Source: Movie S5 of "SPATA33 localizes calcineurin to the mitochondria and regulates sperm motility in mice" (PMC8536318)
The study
The authors search for testis-enriched mouse proteins carrying a motif that can bind the phosphatase calcineurin, make mutant mice for candidates with CRISPR/Cas9, and examine sperm motility and male fertility. The sperm flagellum is divided into midpiece, principal piece and end piece.

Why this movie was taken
It is the wild-type (Spata33 WT/WT) control for a second Spata33 mutant line, a large deletion (LD) of 9,087 bp; the label in the frames reads "Spata33 LD WT". A companion movie shows the LD/LD mutant. Spermatozoa from the cauda epididymis were filmed after 10 min of incubation in TYH medium, with a high-speed camera on an upright microscope. Images are greyscale, bright sperm on a dark background; no fluorescent marker is mentioned. Single panel, recorded at 200 frames per second and played at 20 (1/10 speed); 160 frames. No clock or scale bar is seen in the frames supplied, and it is not stated whether the file is one continuous recording.

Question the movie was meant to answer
How do wild-type spermatozoa swim, and how do the different parts of their flagella move during beating?

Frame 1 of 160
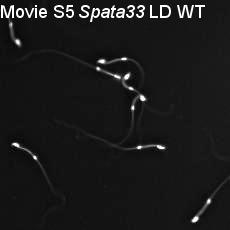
These are wild-type mouse spermatozoa, each a hook-shaped head driven by one long flagellum. Dynein arms slide the axoneme's microtubule doublets using ATP, and because that sliding is restrained and switches sides, it becomes bends that normally travel from head to tip. The midpiece wraps the axoneme and its outer dense fibres in mitochondria; most of those fibres run on, tapering, into the principal piece (PMC6696699, PMC11276731), where a fibrous sheath with glycolytic enzymes replaces the mitochondria and the membrane carries the CatSper calcium channel. Losing the sperm isoform of calcineurin, a calcium-dependent phosphatase, is known to make the midpiece inflexible (PMC12722626), so this control should show how far a normal midpiece bends during beating.

After 10 minutes in TYH the cells are probably active but not yet hyperactivated. Light scattering picks out the head and midpiece, and a bright bead ends the midpiece roughly a fifth of the way along the flagellum, where the principal piece begins; it is probably a retained cytoplasmic droplet at the annulus. The cells are caught in different shapes: in the central group one midpiece curves into a tight C behind its head while a neighbour's is almost straight, and several principal pieces carry broad bends. That fits unsynchronised beating and a flexible midpiece, but a single frame cannot separate active bending from fixed curvature.

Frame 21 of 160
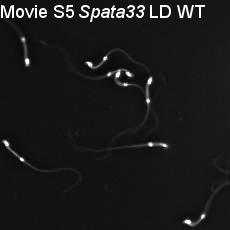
In about a tenth of a second the flagella run through a beat or more, so most of these midpieces bend actively. Dynein activity probably switches between sides of the axoneme. The isolated cell on the left shows it best: its midpiece goes from arched one way to curved the other within about 35–65 ms, then straightens, while a bend in its principal piece travels toward the tip. The central cell with a hooked neck straightens and hooks again about 65 ms later, suggesting roughly 15 Hz; its neighbour below bends and straightens more slowly. These midpieces flex within the beat, unlike the stiff midpieces known from loss of sperm calcineurin.

One cell differs. The tight C noted earlier only loosens to a wider arc after about 50–70 ms and then curls again on the same side, while its principal piece shifts. Its midpiece is therefore not rigid, but it is biased to one side, perhaps by asymmetric dynein activity or by contact with the neighbour whose head overlaps it. The left and upper-left cells also gain ground, which fits forward swimming.

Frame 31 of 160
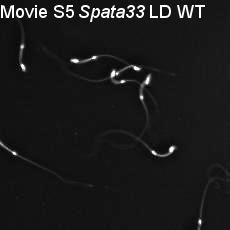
The flagella complete much of another beat in these 50 ms, and the clearest example shows bending of the whole flagellum. The cell lying below the group begins nearly straight; its midpiece then curls into a deep U, while the adjoining principal piece arches the opposite way and that arch shifts tailward. Opposed, travelling bends are expected when dynein-driven sliding on one side of the axoneme gives way to sliding on the other. In the isolated cell on the left, whose head swings out of view, the distal bend runs out at the tip and leaves the principal piece almost straight.

The central C-shaped midpiece stays curved for 5–10 ms, unfolds nearly straight by about 20 ms, and has curled again on the same side by the end. This argues against fixed curvature or firm adhesion; a long dwell in one phase of a slow, one-sided beat is more likely. The cell crossing it loses its arch and re-arches within about 50 ms, near 20 Hz. The hook-necked cell just behind bends from nearly straight into its hook and only begins to release at the end.

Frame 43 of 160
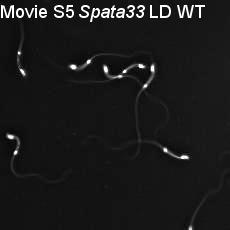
In these 60 ms the midpieces bend fully and reverse, while beat rhythm differs from cell to cell. The isolated cell's midpiece goes from nearly straight to a deep hook and swings the head back into view, although the midpiece end barely moves. That marks internally driven bending, probably doublet sliding resisted at the base. Its principal piece then develops a large curve behind the hook.

The cell lying below the group opens its U by about 30 ms and swings its head the other way, while the arch in its principal piece fades distally; its midpiece end moves forward. In the cell above it, the hooked neck straightens within about 10 ms, wavers, and ends bent to the opposite side, and its principal piece also reverses curvature. The side of its larger bend has changed, either because sliding now favours the other side or because the cell has rolled about its long axis, as mouse sperm often do (PMC4354980); a flat view cannot separate these.

The central cell stays hooked for about 40 ms, then opens to a broad arc, roughly 80 ms after it last unfolded. Its beat is therefore slower, near 12 Hz, and still one-sided; contact with neighbours could also slow it.

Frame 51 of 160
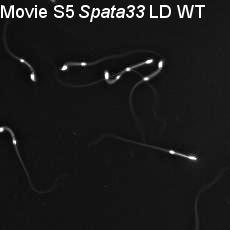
The flagella keep generating bends near the head and passing them tailward, and these 40 ms show that propagation most clearly. In the lowest cell of the group the midpiece curls further, then straightens within about 10 ms, while the arch in its principal piece travels towards the tip and the cell moves forward. This fits a sliding pattern that propagates along the axoneme.

At the group's right edge, a midpiece straightens, reverses mildly and bends back. One principal-piece bend moves distally and another of the same sense forms behind the midpiece, so nearly a full beat takes about 40 ms, suggesting 20–25 Hz in this cell for now.

The isolated cell's hook opens, then re-forms on the same side without a clear reversal, suggesting a biased beat. The central hooked cell tightens rather than opening, while its arched neighbour waits about 25 ms before straightening quickly. Brief holds thus coexist with midpieces that bend freely.

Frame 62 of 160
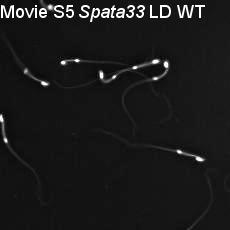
Two of these cells now complete close to a full beat in about 45 ms, so a rhythm near 20–25 Hz looks real rather than a momentary burst in them. At the group's right edge the midpiece tightens into a C, straightens within 10 ms, arches mildly the other way, then re-forms the C; its principal-piece bend fades distally as a new one of the same sense grows just behind the midpiece. The upper-left cell reverses at a similar pace and moves forward.

Other midpieces run more slowly. The isolated cell holds its hook for about 35 ms, then opens within 10–20 ms, while the lowest cell hooks briefly and straightens. The central midpiece widens from a hook to a shallow trough after about 25–30 ms, some 80 ms after its last opening, and then hooks again on the same side, as what appears to be its principal piece passes a bend tailward. That makes it a regular but slow and one-sided beat, probably from biased dynein activity, rather than a midpiece simply held bent; contact with the cell beside it could still add to the bias.

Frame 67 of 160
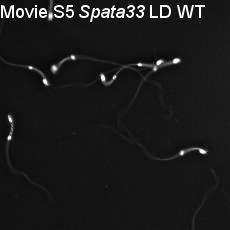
A bend passes from midpiece to principal piece most clearly here in the lowest cell. Its midpiece begins almost straight, a shallow curve forms near the midpiece end within about 10 ms, and that curve then deepens just behind the annulus while the midpiece arches the opposite way. Sliding therefore probably switches sides near the base while the previous bend is still travelling distally, so a flexible midpiece both starts bends and hands them on.

At the group's right edge the midpiece C opens in 10–15 ms and ends mildly reversed, while the principal-piece bend moves tailward by about one midpiece length in 25 ms. The upper-left midpiece also reverses.

The topmost cell's midpiece first looks much too short, then extends and bends, so it was probably tilted out of the focal plane; some apparent holds or straightenings could come from such tilting or rolling. The central hooked cell stays bent, now for longer than its neighbours' beat, so bias or contact remains likely.

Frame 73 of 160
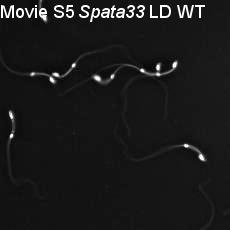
Midpiece reversal and the launch of the next principal-piece bend are now visible together in the cell whose head faces the upper-left sperm. Its midpiece loses its arch within 10–15 ms and curves the opposite way, while a broad bend grows behind the annulus and moves tailward. This fits the base switching its sliding direction while the earlier bend still propagates. The upper-left midpiece straightens, bows mildly the other way and arches again in about 30 ms, near the upper end of the rhythms seen so far. The two heads meet, yet both flagella keep beating.

The lowest cell's midpiece deepens its arch, then relaxes, as the trough behind it moves distally by about one midpiece length. At the right edge, two overlapping midpieces curve the same way almost together, perhaps through contact or fluid coupling. The central hooked midpiece starts to open only in the last 5 ms, favouring a long dwell over permanent fixation.

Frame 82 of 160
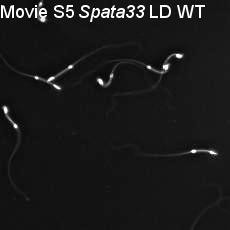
Two touching cells at the group's right edge now fall out of phase, so each flagellum mostly times its own beat and any coupling between them is loose. My suggestion that they bent together through contact or fluid coupling holds only briefly. The rear cell's midpiece straightens in 10 ms, bows mildly the other way, then forms a deep U by the end, so its beat takes at least 45 ms. Its partner straightens, then arches oppositely.

The isolated cell shows renewal of the wave after a lull. Its old bend runs out at the tip while the rest stays nearly straight for about 20–30 ms; its midpiece then curves the reverse way as a new bend grows just behind the annulus. That fits sliding switching near the base, and this reversal weakens my idea of a persistently one-sided beat there.

The central hooked midpiece partly opens and re-hooks on the same side, again roughly 80–90 ms after its previous opening, so bias remains plausible there but fixation does not. The lowest cell passes a crest tailward as it advances.

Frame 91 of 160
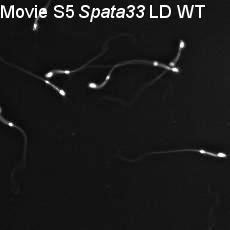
A fast switch follows a long hold in three midpieces, which suggests that dynein-driven sliding can dwell on one side and then change over abruptly. The central hooked cell keeps its hook for about 35 ms, then opens substantially in the last 10 ms, swinging its head outward. That again weakens fixation by contact, although it has not reversed.

At the group's right edge, the rear cell's U and its partner's opposite C both deepen for about 20 ms. Both then release within about 10 ms: the U becomes almost straight by about 35 ms, and the partner's C straightens and bows mildly the other way. As it opens, the main bend in the partner's principal piece moves rapidly tailward, so release of the midpiece and distal propagation go together here.

The lowest cell shows a smoother beat: its midpiece passes from arched through straight to slightly reversed while a trough travels distally, and the head gains about half a midpiece length. The isolated cell's new bend likewise grows and moves tailward.

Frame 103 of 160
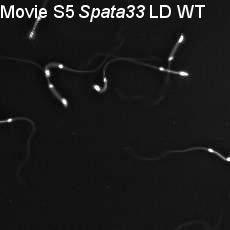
The lowest cell completes nearly one full beat here, with base and tail handing bends on in sequence. Its midpiece goes from almost straight to a deep upward curve within about 20–30 ms, straightens, and is arched the opposite way 40 ms after the deep curve began. Meanwhile a crest travels down the principal piece and a trough forms behind it at the annulus. This fits dynein-driven sliding switching sides near the base while earlier bends still propagate, at roughly 16 Hz, and the cell keeps swimming forward.

Of the crossed cells at the right edge, the upper one hooks its midpiece, holds it for about 20 ms, then straightens within 10 ms, as the bend behind it moves tailward. Its partner's midpiece seems to shorten and lengthen, probably tilting.

The central hooked cell re-hooks more tightly on the same side without reversing, supporting a biased beat. The cell touching the upper-left sperm also deepens its arch as a trough moves tailward, so contact does not stop bending.

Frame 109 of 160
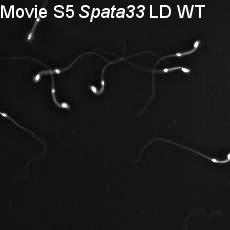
The midpiece starts a bend and passes it across the annulus within about 20 ms in the upper of the crossed cells. Its midpiece is straight for the first 5 ms, arches over the next 10 ms, then straightens and curves the opposite way, while the arch reappears just behind the annulus. The older, broad principal-piece bend meanwhile runs toward the tip and nearly flattens. This fits sliding switching sides near the base while earlier bends still travel, across a boundary where mitochondria give way to fibrous sheath.

The lowest cell sends a crest tailward by about two midpiece lengths in 30 ms as its midpiece reverses into a U, and the isolated cell's bend also moves distally.

The two cells that met now cross without sticking. The upper-left sperm's midpiece reverses and curves back; the other's straightens and re-arches on the same side, so that cycle lacks a clear reversal. The central hook persists while its principal piece changes shape, again suggesting that distal beating continues behind a biased midpiece.

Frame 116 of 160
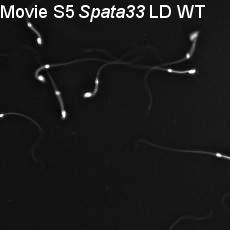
Several midpieces release together in these 35 ms, most tellingly in the central hooked cell. Its midpiece unbends to a shallow curve within about 20 ms, one of its widest openings so far, then re-bends on the same side as a bend sharpens just behind the annulus. A rigid or glued midpiece could not do this; dynein activity biased toward one side remains likely, since it never clearly reverses.

Of the two crossing cells, one midpiece tightens into a C while the other holds its bend for about 20 ms, straightens over the next 10 ms and ends mildly reversed, so each keeps its own phase. At the right edge, the upper cell's hook also opens quickly at the end, with its principal-piece bend lying about one midpiece length farther back; its partner's midpiece reverses.

The lowest cell's crest runs tailward and fades as its head leaves view. The isolated cell grows a new arch behind the annulus, although its midpiece can no longer be judged.

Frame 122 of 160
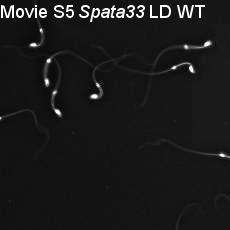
Two midpieces now hand their curvature to the principal piece as they change shape, suggesting that dynein-driven sliding switches near the base while the earlier bend keeps travelling. In the crossing pair, one midpiece loses its mild arch by about 10 ms and curves the opposite way by 20–30 ms, while a bend of the original sense deepens just behind its annulus. Its partner holds its C for about 15 ms, then opens almost straight in the next 15 ms as an arch forms behind the annulus. The two stay out of phase despite crossing.

At the right edge, the lower cell's midpiece reverses from a shallow curve to a hook in about 25 ms, while the upper one arches and then reverses mildly as its arch reappears behind the annulus; some early apparent shortening there is probably tilting.

The central cell tightens its hook again on the same side while an opposite bend sharpens behind it, so its bias still does not block distal bending. The isolated cell's crest continues tailward.

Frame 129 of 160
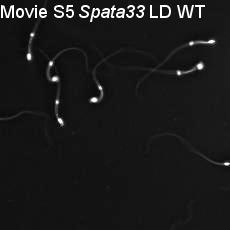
Dynein-driven sliding again dwells on one side and then switches, in two cells out of contact with each other. The lower cell at the right edge and the one at the top edge both hold their hooks for about 15 ms. Over the next 20 ms the first passes through straight to mildly reversed and the second opens nearly straight, so each midpiece can store a strong bend and still release it fast.

In the crossing pair, both midpieces straighten within 10–15 ms and then re-arch on the same side, with little reversal. The upper one curls deeply in the same sense as the arch behind its annulus, so midpiece and proximal principal piece bend as one loop. This probably reflects a sliding bias, or tilt that hides a reversal. The lower one gains about half a midpiece length.

The lowest cell passes from nearly straight to a broad crest with a fresh trough behind its annulus, renewing its wave. The central midpiece stays hooked while its distal flagellum changes shape.

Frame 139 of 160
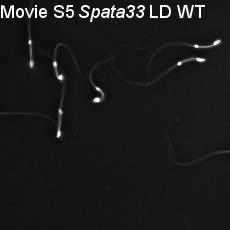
A deep bend now passes out of the midpiece of the upper cell in the crossing pair. Its midpiece holds a tight C for about 25 ms, then opens almost straight within 10 ms, and the arch behind its annulus becomes narrower and sharper. The loop I described last time is therefore probably a travelling bend delayed near the base, where dynein-driven sliding dwells before switching.

Its partner keeps a quicker rhythm. Its midpiece straightens, curves slightly the other way, re-arches by 35–40 ms and straightens again, near 25 Hz, and the cell gains about half a midpiece length.

At the right edge, the lower midpiece reverses in about 25 ms while a trough moves distally. The upper one bends mildly as an opposed arch lies behind its annulus. The lowest cell's trough also runs tailward as its midpiece leaves view, and the isolated cell's crest flattens toward the tip. The central hook tightens on the same side while an opposite bend sharpens behind it, consistent with biased sliding.

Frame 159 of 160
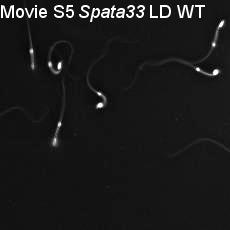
Most of these flagella complete between one and two beats in these 100 ms. At the right edge, the lower cell's midpiece hooks, straightens and re-hooks in about 45 ms. The upper cell's midpiece bends into a U, which reappears just behind the annulus as the midpiece straightens and arches the other way, and the same trough is there again 50 ms later. In the crossing pair, the upper midpiece goes from C to nearly straight and back, its tightest curls about 70 ms apart, while its principal piece stays curled in the same sense. These fit dynein sliding switching at roughly 14–22 Hz. The lower cell of that pair breaks its quick rhythm: its midpiece stays bent one way for about 50 ms, then straightens as its head blurs, probably tilting out of focus.

The central midpiece unfolds to a shallow curve within about 20 ms, then re-hooks on the same side, one slow beat of about 85 ms, so it is flexible but probably biased. The sperm at the top edge keeps a short midpiece with little bend, perhaps because its beat plane is seen edge-on.

These wild-type midpieces actively bend and pass bends to the principal piece; what SPATA33 contributes requires the mutant movie.

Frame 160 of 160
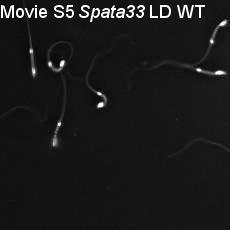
The flagella keep bending over these last 5 ms, so the movie ends mid-beat. At the right edge, the lower cell's midpiece starts to release: its head swings outward from the hook and the midpiece flattens to a shallow curve, probably as dynein-driven sliding on one side gives way. In the principal pieces lying behind this overlapping pair, a crest moves tailward by roughly a third of a midpiece length. Similar crests move toward the tips of the isolated and lowest cells, whose midpieces are out of view.

The top-edge sperm's midpiece appears about a third longer although its distal end barely moves. A midpiece should not stretch that fast, so this supports my suggestion that it was tilted and seen partly end-on.

The upper midpiece of the crossing pair opens slightly. The central midpiece stays hooked while its distal flagellum shifts, so this hold still does not stop bending farther back.

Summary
These wild-type sperm swim as dynein slides the axoneme's microtubule doublets; restrained sliding becomes bends that travel tailward. Over about 0.8 s (160 frames at 200 per second), midpieces bend, straighten and often reverse, and many pass bends across the annulus into the principal piece. Rhythm differs between cells. The upper-left sperm is fastest, with same-side midpiece bends mostly 35–50 ms apart (20–28 Hz). The lowest cell repeats in about 60–70 ms, and the right-edge cells range from about 40 to 75 ms. The central cell is slowest: it partly opens every 80–110 ms, or 9–12 Hz, and never clearly bends to the other side. Several midpieces dwell on one side for 15–40 ms and then open within 10–20 ms, as three do by frame 91, probably because sliding holds on one side before switching. The lowest cell advances nearly four midpiece lengths between frames 1 and 122, about 0.6 s, as crests run down its principal piece. Neighbours cross without sticking and mostly keep their own phase.

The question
The movie answers clearly, though mostly qualitatively, how these flagella move. Wild-type midpieces are flexible: they curl into C or U shapes, straighten and often reverse (frames 21, 62, 82, 129). Bends appear in the midpiece and then behind the annulus (67, 109, 122), and principal-piece bends travel tailward and fade near the tip (31, 103). The end piece is not resolved.

It answers swimming only partly. Several cells progress, the lowest almost straight, while the central one turns. Some apparent reversals may be rolling: in the lowest, upper-left and one right-edge cell the larger midpiece bends keep to one side for two or more beats and then change sides. Few cells, short tracks, tilting and no scale bar limit speed and path measurements. The role of SPATA33 needs the LD/LD movie.

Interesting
First, the central midpiece hooks on only one side while its distal flagellum beats and its path turns. Mouse sperm that do not roll are known to circle because their beat is asymmetric, whereas rolling evens the asymmetry out (PMC4354980). This cell may therefore be a non-roller and the side-switching cells rollers; locally biased, perhaps calcium-dependent, sliding is another explanation. I am confident of the asymmetry, not its cause. Following the head's hook to score rolling, with calcium imaging and with or without external calcium, would test it.

Second, the upper crossing cell ends with midpiece and principal piece curled almost into a ring (frame 160). The loop forms behind the annulus around frame 122 and lasts nearly 200 ms, through three midpiece curls that seem to feed it bends of the same sense, so it is more than a single extreme beat. This could be early hyperactivation, which would qualify my first note; overlap and tilt make me unsure. Longer three-dimensional recordings at 10 and 120 min, with CatSper blocked or absent, would test this.

Third, a bright bead persists at nearly every visible midpiece end. It is probably a retained cytoplasmic droplet, which mouse sperm generally keep after release (PMC3796460), though optical contrast at the annulus is possible. Annulus and membrane staining, then comparing beats with and without droplets, would show whether it affects bend transfer.

